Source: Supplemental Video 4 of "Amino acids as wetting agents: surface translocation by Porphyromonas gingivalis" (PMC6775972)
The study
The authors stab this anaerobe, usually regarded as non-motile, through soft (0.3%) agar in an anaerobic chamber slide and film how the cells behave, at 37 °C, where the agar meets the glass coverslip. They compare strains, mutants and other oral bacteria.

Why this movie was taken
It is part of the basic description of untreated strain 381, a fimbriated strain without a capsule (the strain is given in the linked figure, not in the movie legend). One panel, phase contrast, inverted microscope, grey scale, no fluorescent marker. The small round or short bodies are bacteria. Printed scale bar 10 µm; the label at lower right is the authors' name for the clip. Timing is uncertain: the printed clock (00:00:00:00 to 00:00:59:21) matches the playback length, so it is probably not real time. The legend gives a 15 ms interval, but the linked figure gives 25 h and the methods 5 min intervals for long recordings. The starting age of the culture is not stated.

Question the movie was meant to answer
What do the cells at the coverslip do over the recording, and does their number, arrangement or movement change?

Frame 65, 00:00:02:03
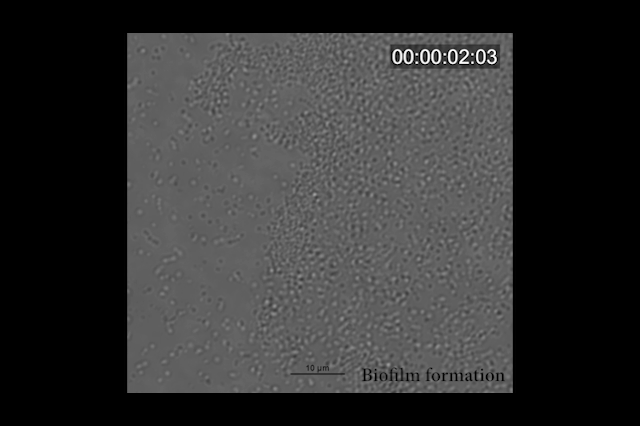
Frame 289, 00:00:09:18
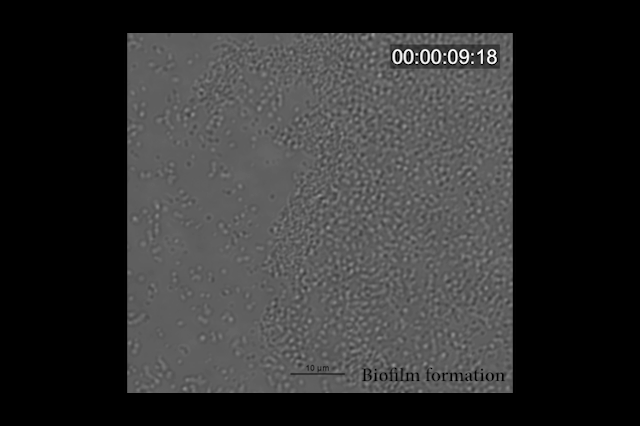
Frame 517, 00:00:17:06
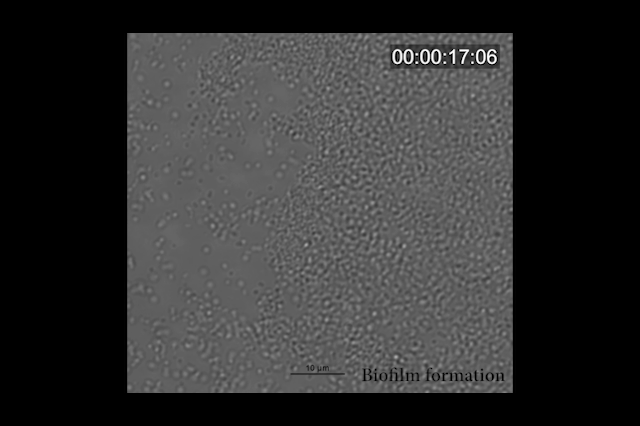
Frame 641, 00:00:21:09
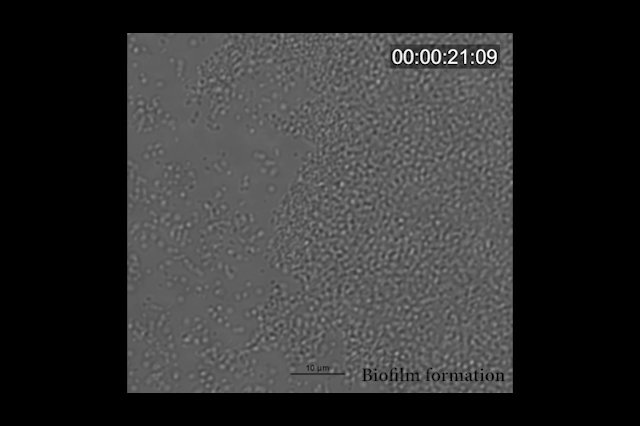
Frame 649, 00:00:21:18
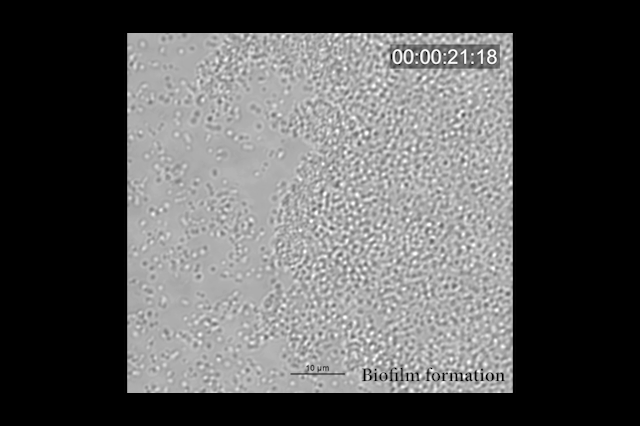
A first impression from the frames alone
Held zone spreads inward from the rim while the deeper layer stays fluid at similar coverage. Seen: rim cells keep a recognisable pattern over many exposures. The notes measure the band where most cells keep their places at about 10 µm early and 15-17 µm late. Deeper cells change neighbours at almost every exposure even when the glass is nearly full. Inference: crowding alone does not stop the cells, so a solid-like zone may grow inward from the margin by adhesion, matrix or overlap. The fluid interior could be active movement or passive exchange with cells off the glass. The driving force is not resolved.

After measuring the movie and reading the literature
Fixed rim stays put; slowing spreads behind it
At one colony edge in one movie of a gum-disease bacterium, a strip of cells holds its pattern from the start at about constant width, while the pattern just behind it comes to change more slowly and the deeper pattern, at similar crowding, keeps changing.

What holds the rim, and what slows the cells beside it, cannot be tested here: no stain, depth series, beads or known interval exists for this stage, and the evidence is one margin in one movie.

What is seen is two kinds of pattern side by side. At the steep margin a strip of bacteria stays in place: averaging twelve exposures leaves its cells sharp while the interior dissolves to grey. In 16 of 16 time windows the rim correlates at 0.86-0.97 with the next exposure, against 0.02-0.18 at 31 µm. The rim is not frozen for good: correlation falls to about 0.5 after 40 exposures and 0.12 after 190.

The claimed spread inward is half right. If 'held' means similar one exposure later, the zone is 14 µm wide in the first two windows and 16-23 µm in all 14 later ones. If it means similar eight exposures later, it is 10-13 µm in all 16, without trend. At a stricter threshold the lag-1 gain is only about 2 µm, and following the moving edge the lag-8 strip even shrinks, from 9.4 to 7.3 µm. The lag-1 rise has a positive slope before and after the brightness jump separately, mostly before. So what spreads is slowing, not a solid.

Density alone does not order the pattern: among tiles with almost no gaps, late correlation falls with depth in 8 of 8 columns and rises over time in 6 of 8, though the gap measure is coarse.

The simplest account is attached or otherwise immobilised rim cells, present from the start, with mobile neighbours slowing as the sheet fills. A held island and single cells on open glass fit, although the island loosens late (0.42). The paper says some cells stopped and attached, and reports late aggregates with many dead cells, so a dying rim is open. The interior has a third of the rim's fine detail, so replacement from above may mimic lateral motion.

Other movies do not repeat it (0 of 5): no held band at 85 h in strain 381 or behind the ΔfimC front; antibiotic-treated cells are held everywhere. They film other stages.

The source gives attachment in words with two stills, without map or width in what was read. The nearest known result is coexisting arrested and mobile cells in B. subtilis; glassy slowing in E. coli and mobile/immobile borders in Serratia are related. A modest new case of a known kind.

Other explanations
1. Rim is a dying or dead aggregate (about 20%; could be the cause of holding). FOR: the paper reports motionless elongated cells and islands with many dead cells after 85 h. AGAINST: slow remodelling of the rim, weak. No stain; not excluded.
2. Focus or depth (about 20% as main cause): interior cells lie in another plane or several layers and are replaced from above. FOR: fine detail a third of the rim's, and falling with time everywhere. AGAINST as cause of the lag-1 rise: shuffled-control correlation about unchanged (0.28-0.32), rim correlation does not rise, time outweighs fine detail in a regression (0.087 against -0.021; shared trend, so weak). Not excluded.
3. Density alone (about 5%). FOR: NCC rises as gaps fall, r -0.14 to -0.36 in 4 of 4 columns tested. AGAINST: depth order at under 3% gap in 8 of 8 columns; in a joint regression the gap coefficient is -0.02, depth -0.17, time 0.06.
4. Solid or matrix zone growing inward (under 5% as stated). FOR: lag-1 width, and slightly lag-2. AGAINST: lag-8 flat or shrinking.
5. Drift, codec or splice (under 2%). AGAINST: drift removed; interior changes fully while the rim holds; the pre-jump segment alone shows the rise.

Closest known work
NEAREST: PMC9200279 (opened; passages). B. subtilis swarm-to-biofilm transition: immotile matrix-secreting cells trap swarmers in stationary aggregates while cells outside keep moving at coverage near 1. Same: arrested and mobile cells coexist; crowding alone does not arrest. Differs: flagellated swarmers, seconds, aggregates inside the swarm, EPS reporter. Left as new: the organism, a held strip of constant width at a margin, and a lag-1 slowing zone behind it that widens.
PMC11238424 (opened; passages): E. coli slows and vitrifies heterogeneously as density rises. Differs: uniform growth in a device; no fixed rim in the passages read.
PMC6299137 (opened; passages): border between UV-immobilised and active Serratia, 4-10 µm thick, immobile domain eroded. Differs: opposite direction, strong flows.
PMC7963483 (abstract opening only): B. subtilis under a kanamycin gradient.
PMC7847538, PMC6367333 (openings only): P. gingivalis PPAD, translocation and attachment; no mobility map in the openings.
PMC6775972 is the source.

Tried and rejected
Two early runs sliced the wrong axis, discarded; a drift correction saturated at its 6 px limit, replaced by rim-locked registration. Coverage and spot-count proxies saturated, so gap fraction was used, itself coarse. Simple lag maps for ΔfimC mixed glass and colony, replaced by front-relative tiles. The antibiotic control is short and compressed: it shows only that the measure finds held cells. Shared shifts up to about 1 µm were tested and do not rescue the early interior; larger ones were not tested. Not run: profile of a second margin in this movie.

